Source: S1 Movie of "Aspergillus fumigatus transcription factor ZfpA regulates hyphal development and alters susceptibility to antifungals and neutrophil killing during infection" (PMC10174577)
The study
The authors ask whether ZfpA, a regulator of hyphal development, affects how the fungus fares against host immune cells and antifungal drugs, using infected zebrafish larvae and primary human neutrophils in culture. They compare wild-type, zfpA-deletion and zfpA-overexpression strains.

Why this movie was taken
It is the wild-type (CEA10) example of the co-incubation assay. Spores were grown for 8 h to the germling stage in a 24-well plate, then freshly isolated neutrophils from healthy donors were added (100 per spore) and imaged at once at 37°C, 5% CO2, with a 20x objective on an epifluorescence microscope. The caption says two germlings are filmed. Left panel: brightfield, with unlabelled neutrophils and fungus. Right panel: the same field, RFP in the fungal cytoplasm, shown in grey; the authors use the presence of this signal to score a germling as alive. One frame every 3 min for 12 h (clock 0 to 720 min). Scale bar 20 µm.

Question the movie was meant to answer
How do neutrophils and wild-type germlings behave towards each other over 12 h, and what becomes of each germling and its RFP signal?

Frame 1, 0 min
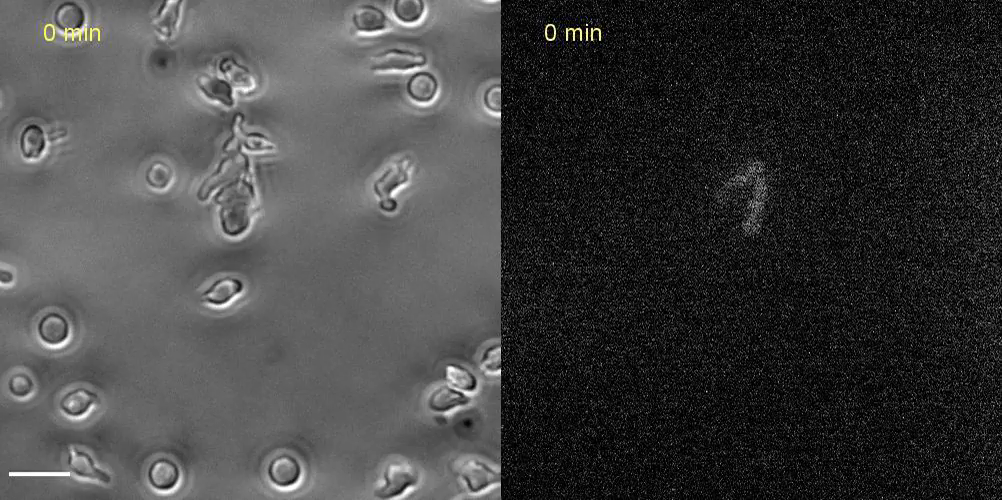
Two *Aspergillus fumigatus* germlings face human neutrophils here. A germling extends its tube at the tip, where vesicles deliver membrane and the enzymes that build the glucan and chitin wall. From other work, neutrophils sense wall β-glucan, largely through complement receptor CR3, and crawl toward fungal and neutrophil-derived attractants. They can engulf spores, but longer filaments must be attacked from outside by clustering, spreading, and releasing NADPH-oxidase oxidants and granule proteins, sometimes with extracellular traps. The contest is whether the tubes outgrow this attack or lose viability. RFP made in the cytoplasm reports an intact, living cell, though its loss alone would not separate lysis from bleaching or quenching.

Both germlings currently count as alive: RFP fills two arms, roughly 15 and 25 µm long, that meet in an inverted V, faint but above background. The arms probably belong one to each germling, although two tubes from one spore could look similar. Contact has already begun, with a neutrophil pressed against the lower part of the pair and elongated cells touching its upper end. Elsewhere, many neutrophils are still round, about 10 µm across, while others are stretched and polarized, so the population is only partly activated or has only partly adhered. Whether any are migrating toward the fungus cannot be judged from one frame.

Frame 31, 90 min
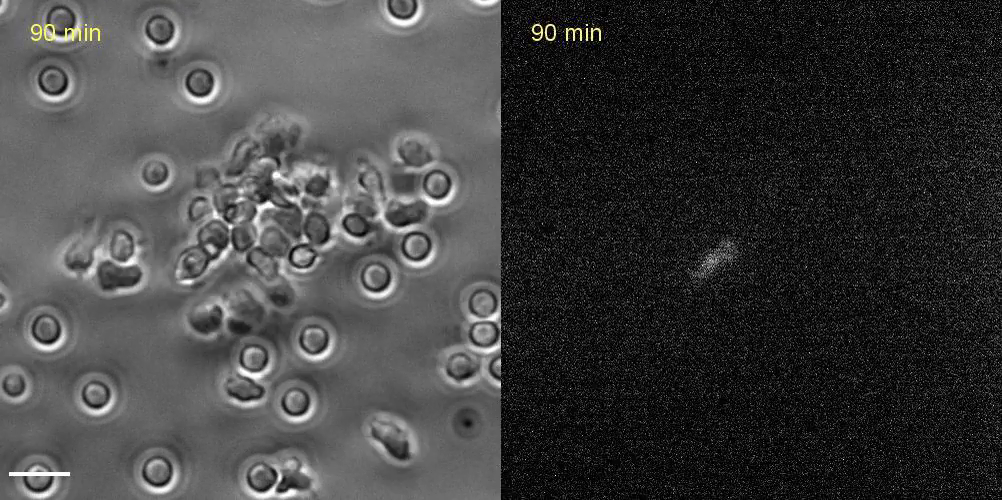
The neutrophils have swarmed onto the germlings: a few contacting cells have grown into a piled-up cluster of roughly 25 to 30. Recruitment accelerated after 30 min, and polarized cells surrounded the fungus by 45 min. In other settings, the first responders relay the call with leukotriene B4 and chemokines, and that probably operates here. Distant cells that stay round show that the response is local.

The neutrophils probably also haul the germlings about. One germling briefly became a bright spot, likely tipped on end, then lay flat again. The two then moved about 30 µm apart, confirming that they are separate germlings.

The longer germling, about 22 µm, has probably been killed. Its RFP still filled it at 60 min after neutrophils had lined its length, shrank to a dim stub by 63 min, and from 66 min left only a faint smear, roughly a tenth of its former peak. Collapse within about 6 min, without a spreading blur, fits a breached membrane better than drift out of focus. The other still counts as alive, but it was already about 18-20 µm long in the first 40 min and is no longer now, suggesting that attack has restrained tip growth from early contact.

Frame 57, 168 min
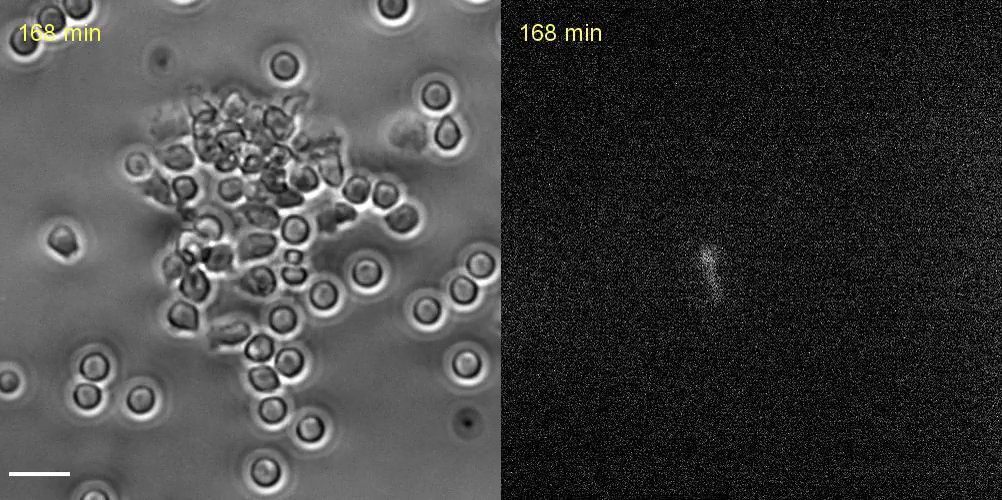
The neutrophils are now containing the surviving germling without having killed it. Its RFP persists, so it still counts as alive, but it remains about 18-20 µm long after another 78 min. Germ tubes usually lengthen measurably in that time at 37°C, so tip growth is probably arrested, although a tip rising out of focus could be missed. The germling swung by 102 min and then shifted little, probably pinned by the neutrophils lining it in the lower arm of the swarm.

The other germling has not regained RFP. A very faint patch, about a tenth of its former peak, has stayed within the densest neutrophil mound since about 80 min, roughly 30 µm from the live germling. It is probably the dead germling's residue, although autofluorescence of the piled neutrophils could look similar. This makes killing much more likely than temporary defocus.

Recruitment continues more slowly, with the swarm reaching roughly 40-50 cells. Many at its edge are round and may be less active. Beside it, an irregular cell is followed by two bodies about 5 µm wide, possibly fragments of a dying neutrophil.

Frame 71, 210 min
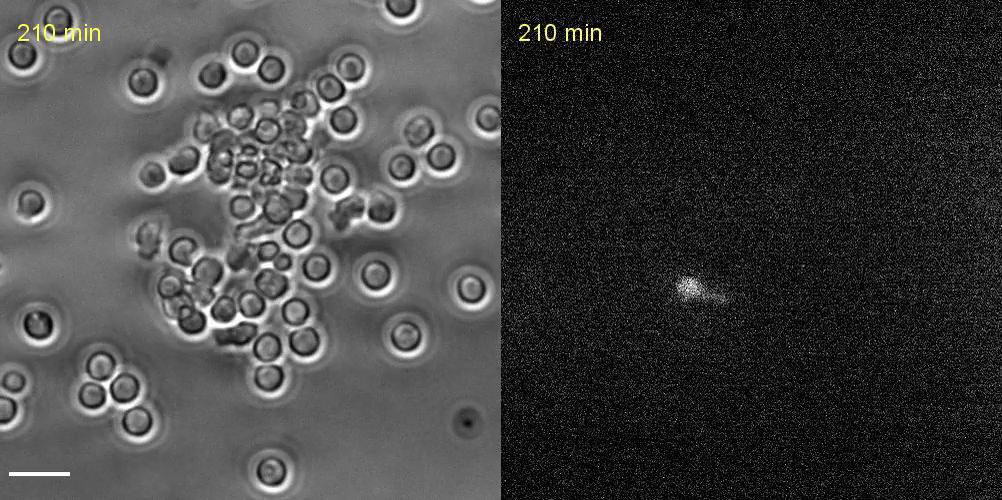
The surviving germling is still alive but contained: its RFP persists, and it spans about 15-20 µm, with no sign of renewed tip growth. Neutrophils probably dragged it around, because its broad end, likely the original spore body, swung roughly 70° between 168 and 195 min while the thin tube end stayed nearly in place. Elongated neutrophils were crawling beside that end, and by 204 min they had gathered into a compact clump around it.

RFP in the broad end then brightened at 204-210 min, while the tube stayed faint. The spore body tipping into focus is the simplest explanation; swelling or cytoplasm withdrawing from the tube is possible. The other germling remains dark.

The swarm has roughly stopped growing. Lines of neutrophils reached it around 189-195 min but had largely broken up by 210 min, and more of its cells are now round and separate, suggesting that recruitment signals are waning. The two small bodies remain intact, so the idea that they are fragments of a dying neutrophil is uncertain.

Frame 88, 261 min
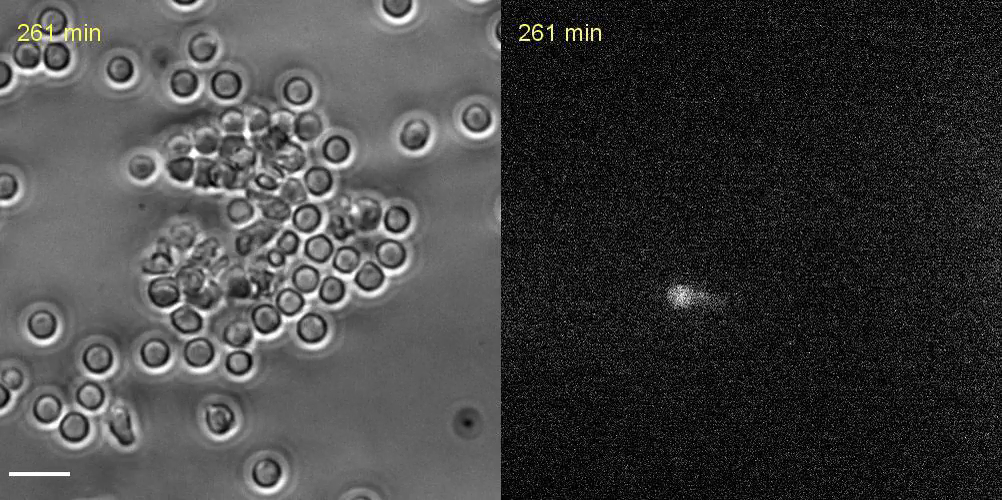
The surviving germling is still held in check rather than killed: its RFP persists throughout, yet at 261 min it spans about 20 µm, little more than at 90 min. It is also being pulled about. The thin tube end stays nearly fixed while the spore end rocks through roughly 50-60°, moving up to about 10 µm, which fits a tube pinned among neutrophils and a spore end tugged by others. At 237-243 min it shortened to a bright body about 12 µm long, then lengthened again, so it was probably tipped toward upright. The contrast between spore end and tube changes with pose, favouring tilt over cytoplasm withdrawal. Yet its total RFP stays about half again its level before 170 min in most poses, so the germling may also be accumulating cytoplasm, by swelling or by growing out of the focal plane.

Neutrophils piled tightly against the spore end until about 252 min; by 261 min they have loosened into flattened, granular cells, probably still spreading over it. The other germling remains dark.

The swarm has not stopped growing, as I suggested: round neutrophils have packed along its flank, opposite the spore-end clump. Few crawlers are visible, so these cells may be sticking after drifting in rather than being strongly recruited.

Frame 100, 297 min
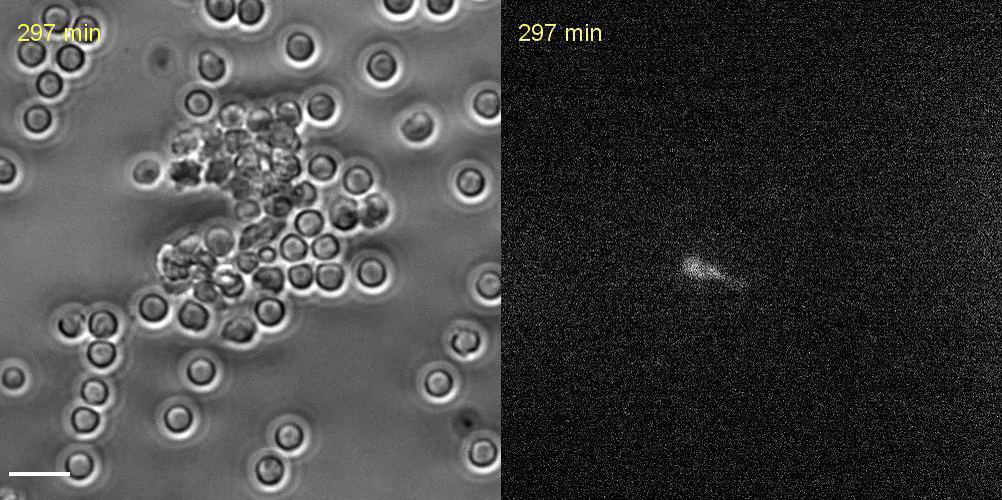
The neutrophils are still attacking and moving the surviving germling without killing it. Cells at its spore end stretched out by 273 min, and dark, elongated neutrophils lined up toward its tube by 279 min. They then bunched into a tight pile at 285 min, flattened, and were compact again by 297 min. As they bunched, the RFP shortened to a bright patch about 15 µm long, then returned to just over 20 µm by 297 min. This quick recovery favours the germling being tipped over its cytoplasm retracting.

Tip growth is still not evident. However, at 267-279 min, when the germling lies flat at its usual length, its total RFP is about one and a half times that before 170 min. Tilt does not explain this, so it is probably making and storing cytoplasm although its visible tube is arrested. Its spore end has shifted about 10 µm, so neutrophil pulling remains the likely cause.

The other germling stays dark. Fewer round neutrophils now line the swarm's flank, supporting loose sticking rather than strong recruitment there. Cells in the larger mound look more irregular and granular, which could mean ruffling and spreading or early death.

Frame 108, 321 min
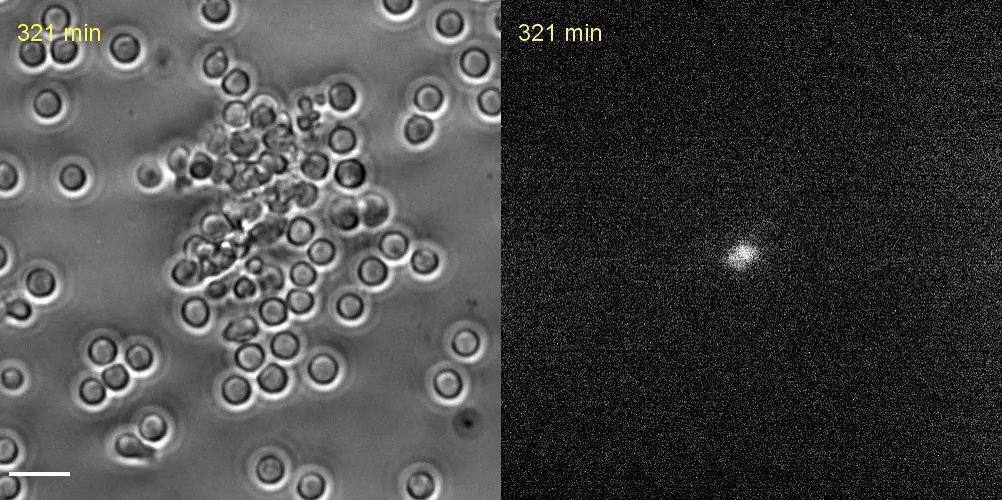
The neutrophils have drawn the surviving germling deeper into the swarm, yet it still counts as alive. Its RFP-filled spore end moved about 15 µm toward the main mound as the clump around it closed the gap separating the two, so cells of the clump are probably pulling together and carrying the fungus along. The visible germling shortened to a bright body by 306 min, lengthened again by 312 min in a new direction, and is now about 10 µm long with a faint extension. This again suggests tilting, with the tube mostly out of focus, though cytoplasm withdrawing from the tube remains possible. Tip growth is still not evident, and the other germling stays dark.

Round neutrophils are collecting again on the swarm's flank, arriving in short chains that regroup within minutes. Without polarized shapes, they are probably drifting in and sticking. A cluster of small bodies at the mound's far edge, seen since 318 min, may be a neutrophil breaking up, possibly by apoptosis.

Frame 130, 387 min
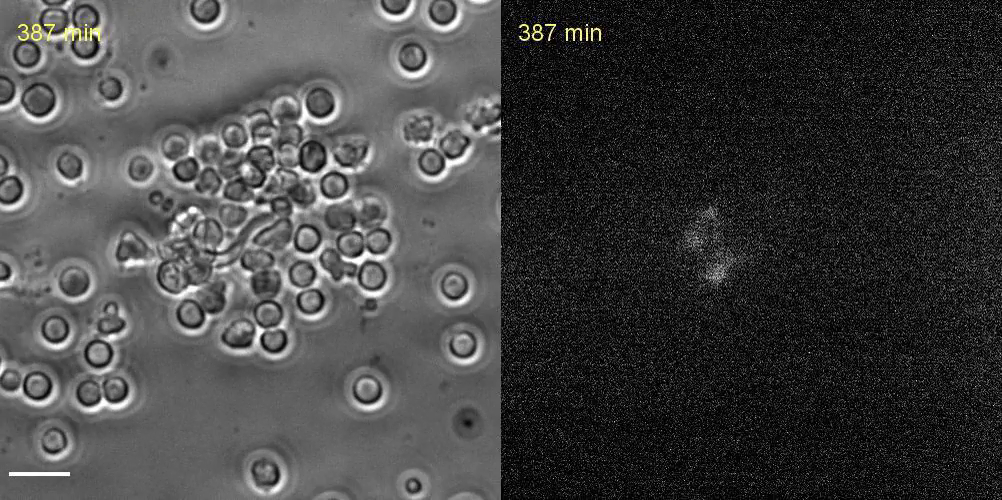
The surviving germling is growing again, despite the neutrophils packed around it. From about 363 min, as the clump loosened, a curved filament became visible between neutrophils, and its end crept about 10 µm farther between 366 and 387 min, in small steps while its base stayed put. That is tip growth in progress, so my suggestion that it had stopped no longer holds. The filament continues from a short RFP extension of the lower body, so it is probably a second germ tube of the living germling. It carries little RFP farther out, where it may be thin or out of focus.

The first arm reappeared by 333 min and reached about 23 µm by 342 min, too fast for growth alone, so a tilted tube probably swung into focus. It then bent into a hook whose curved path, although patchy, is nearer 30 µm.

The brightest RFP faded after 342 min, but the total over the whole fungus did not fall, so the signal is spreading into new arms rather than being lost. The germling counts as alive.

Several neutrophils around it look pale and swollen, possibly dying, while a few crawlers passed without joining.

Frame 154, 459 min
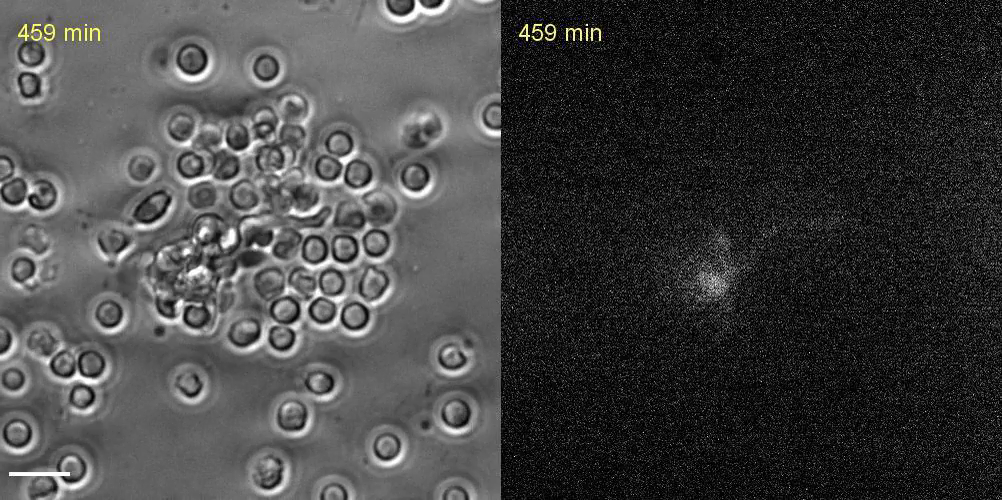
The surviving germling has become a hypha and is escaping the swarm's restraint. The second tube's end advanced about 20 µm between 387 and 450 min, first at nearly 30 µm per hour and then more slowly, threading between round neutrophils. Its visible steps were small and all in one direction, so growth explains them better than refocusing. RFP followed into the tube, faintly by 405-423 min, and at 459 min it runs from the bright base for roughly 50 µm, confirming living cytoplasm. Around the other arm, RFP extended outward from about 408 min, and faint short extensions from the base by 435-447 min suggest further branches.

The neutrophils have renewed their attack at the base. Several polarized cells appeared at the swarm's edge, and between 447 and 459 min cells bunched into a tight, refractile clump while dark cells gathered along the tube. The two RFP bodies then became one hazy patch, probably from tilting or defocus under that pile; leakage from damage cannot be excluded. The distal tube is less crowded, although its end has scarcely moved since about 450 min.

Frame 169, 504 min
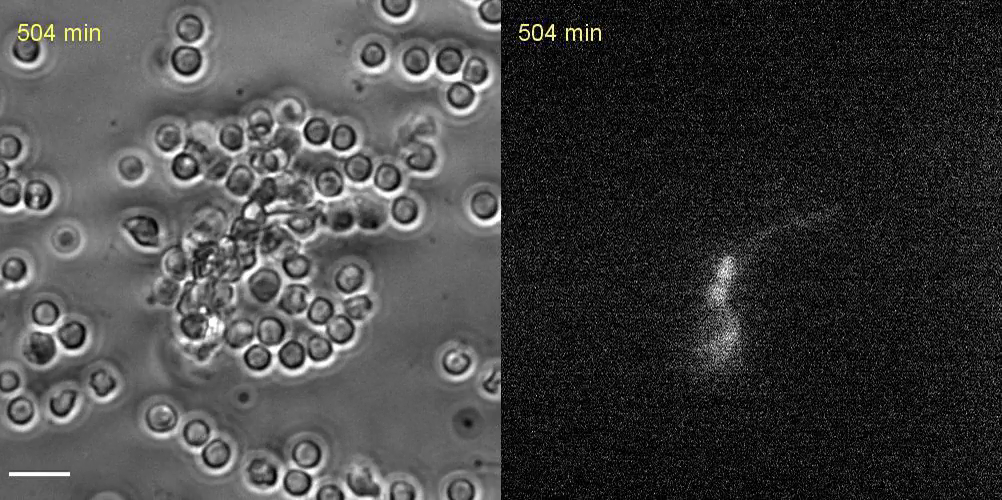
The surviving germling is alive and its base is opening out of the clump, so the neutrophils' renewed attack has not killed it. Its RFP brightened and resolved from a hazy patch into two bodies joined to the long tube, which argues against the leakage I left open at 459 min and favours defocus. The thick basal part now spans nearly 40 µm, against about 20 µm before, pointing away from the tube. Growth and tilting cannot be separated here, because the sharper split by 498 min suggests the base was tipped flatter and overlapping arms may have opened. A slender projection poked from the clump until 489 min, in line with a faint RFP extension, so a second branch probably grew out there.

The original tube has stalled: its end has not measurably advanced since about 450 min, after at least 80 min of steady extension. Dark neutrophils now cover its inner part, so the renewed attack may have checked it.

Neutrophils answer at the new end: a polarized cell crawled up beneath it at 480-489 min, and by 498 min a refractile pile covered the projection. The other germling remains dark.

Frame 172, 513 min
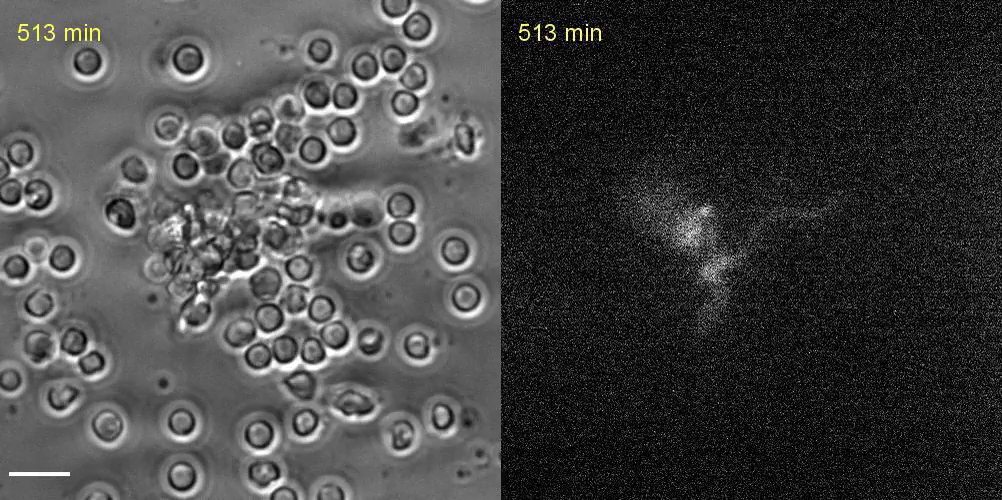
Neutrophils are wrenching the living germling into a new position, exposing a branched body. Between 507 and 510 min, most of its RFP shifted from the lower end to the opposite side of a bright junction, where it has stayed. That is more than 20 µm in 3 min, far too fast for growth. The refractile pile left the lower end as the clump bunched beside the main mound, so the neutrophils probably pulled the thick part around. The long tube bent near its base while its far end hardly moved, suggesting it is anchored.

By 513 min three RFP-bearing arms meet near the junction: the tube, a faint arm of 15-20 µm ending beside a neutrophil, and the swung arm. The swung arm fades into a broad haze, probably a hypha rising out of focus, although leakage cannot be ruled out.

The germling still counts as alive.

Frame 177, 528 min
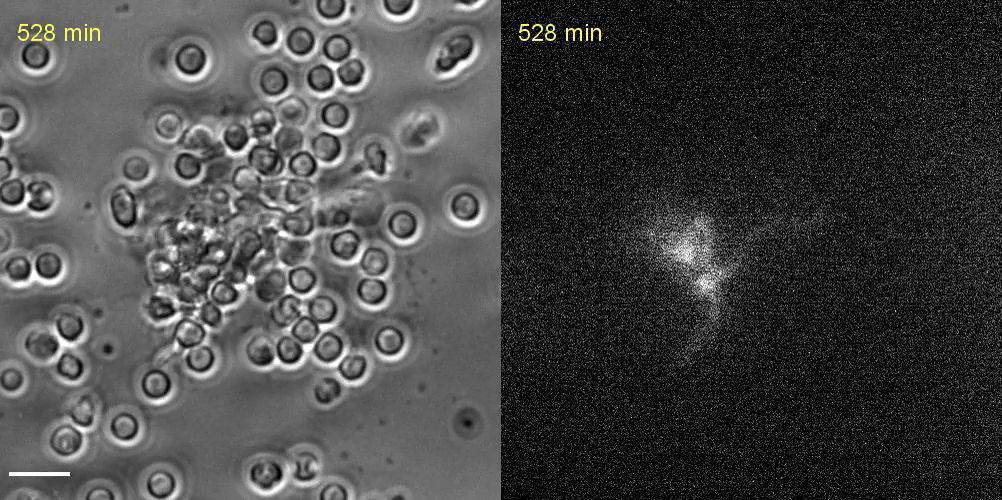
The surviving germling is now a branched hyphal body, with neutrophils still handling it but not visibly killing it. At 516 min the swung arm lay flatter, and its RFP resolved into a thin curve from the junction to a bright spot, then a faint stretch of about 30 µm. A blurred filament protruded from the clump along that line, so the haze at 513 min was a hypha rising out of focus rather than leakage. That arm spans roughly 50-60 µm, too long to be explained by tilting a 20 µm germling, so substantial growth has occurred.

The arm shortened at 519 min, extended again at 522-525 min and is compact at 528 min. Such rapid reversals fit neutrophils pulling or tipping it, not growth or retraction.

The lower arm now curves for about 25-30 µm, with a slender projection emerging beyond the neutrophils; elongation is plausible, though refocusing contributes. The long tube has not advanced. Round neutrophils on the flank merely rearrange, and the other germling remains dark.

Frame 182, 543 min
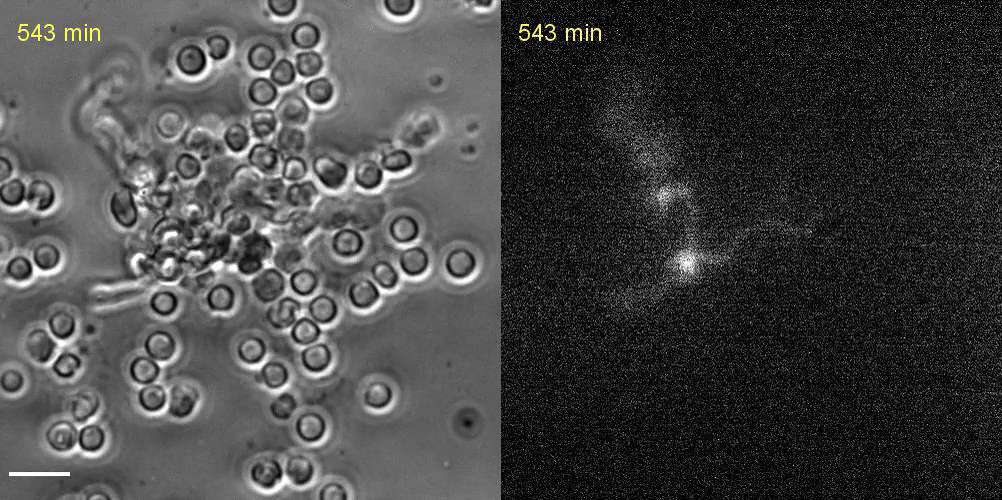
The surviving germling now shows how far it has outgrown the swarm: two hyphal arms project beyond the neutrophils while it stays alive. Between 528 and 531 min, the foreshortened upper arm unfolded outward and the lower arm swung roughly 45° in the same direction, moving away from the long tube. The branched body probably rotated as a unit, pulled by contracting neutrophils or springing free of them, because growth cannot do this in 3 min.

The upper arm reaches about 75 µm from the junction at 534-537 min, with a wavy hypha extending roughly 35-45 µm past the swarm edge. RFP continues into it, confirming a living filament. Its end then blurs, probably tipping out of focus.

The lower arm remains near 28 µm, so the elongation I suggested at 528 min is unsupported. The long tube also has not advanced.

Neutrophils compact near the junction, and dark cells cluster along the long tube's base, but they leave both projecting hyphae largely uncovered. The other germling remains dark.

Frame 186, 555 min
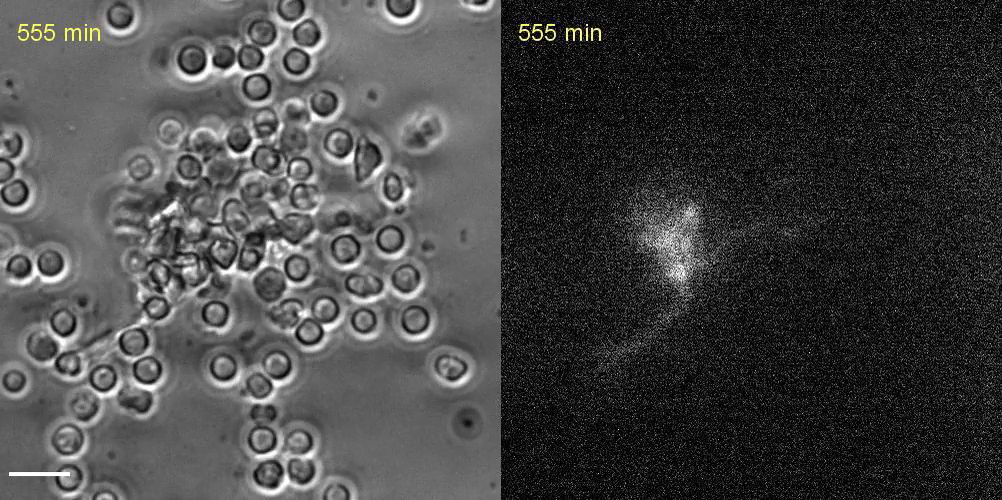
The branched hypha is still alive, and the neutrophils are again tipping it about rather than containing it. The upper arm kept its outward reach until 549 min, drooped toward the swarm at 552 min, then folded up by 555 min: its RFP collapsed into a bright haze beside the junction, and only blurred stubs remain at the swarm edge. Loss of a roughly 60 µm arm in 3 min fits tilting out of focus far better than retraction; because the haze replaces the arm, leakage is possible but less likely.

The lower arm swung away from the upper arm at the same time, so the body probably pivoted again. It now runs sharply for about 40 µm, against 28 µm at 543 min, passing between round neutrophils that barely cover it. Flattening into focus probably explains most of this gain.

Neutrophils at the junction were piled tightly until 552 min, then spread into flat, angular cells, suggesting that their changing grip turned the fungus. The long tube has dimmed without advancing, and the other germling remains dark.

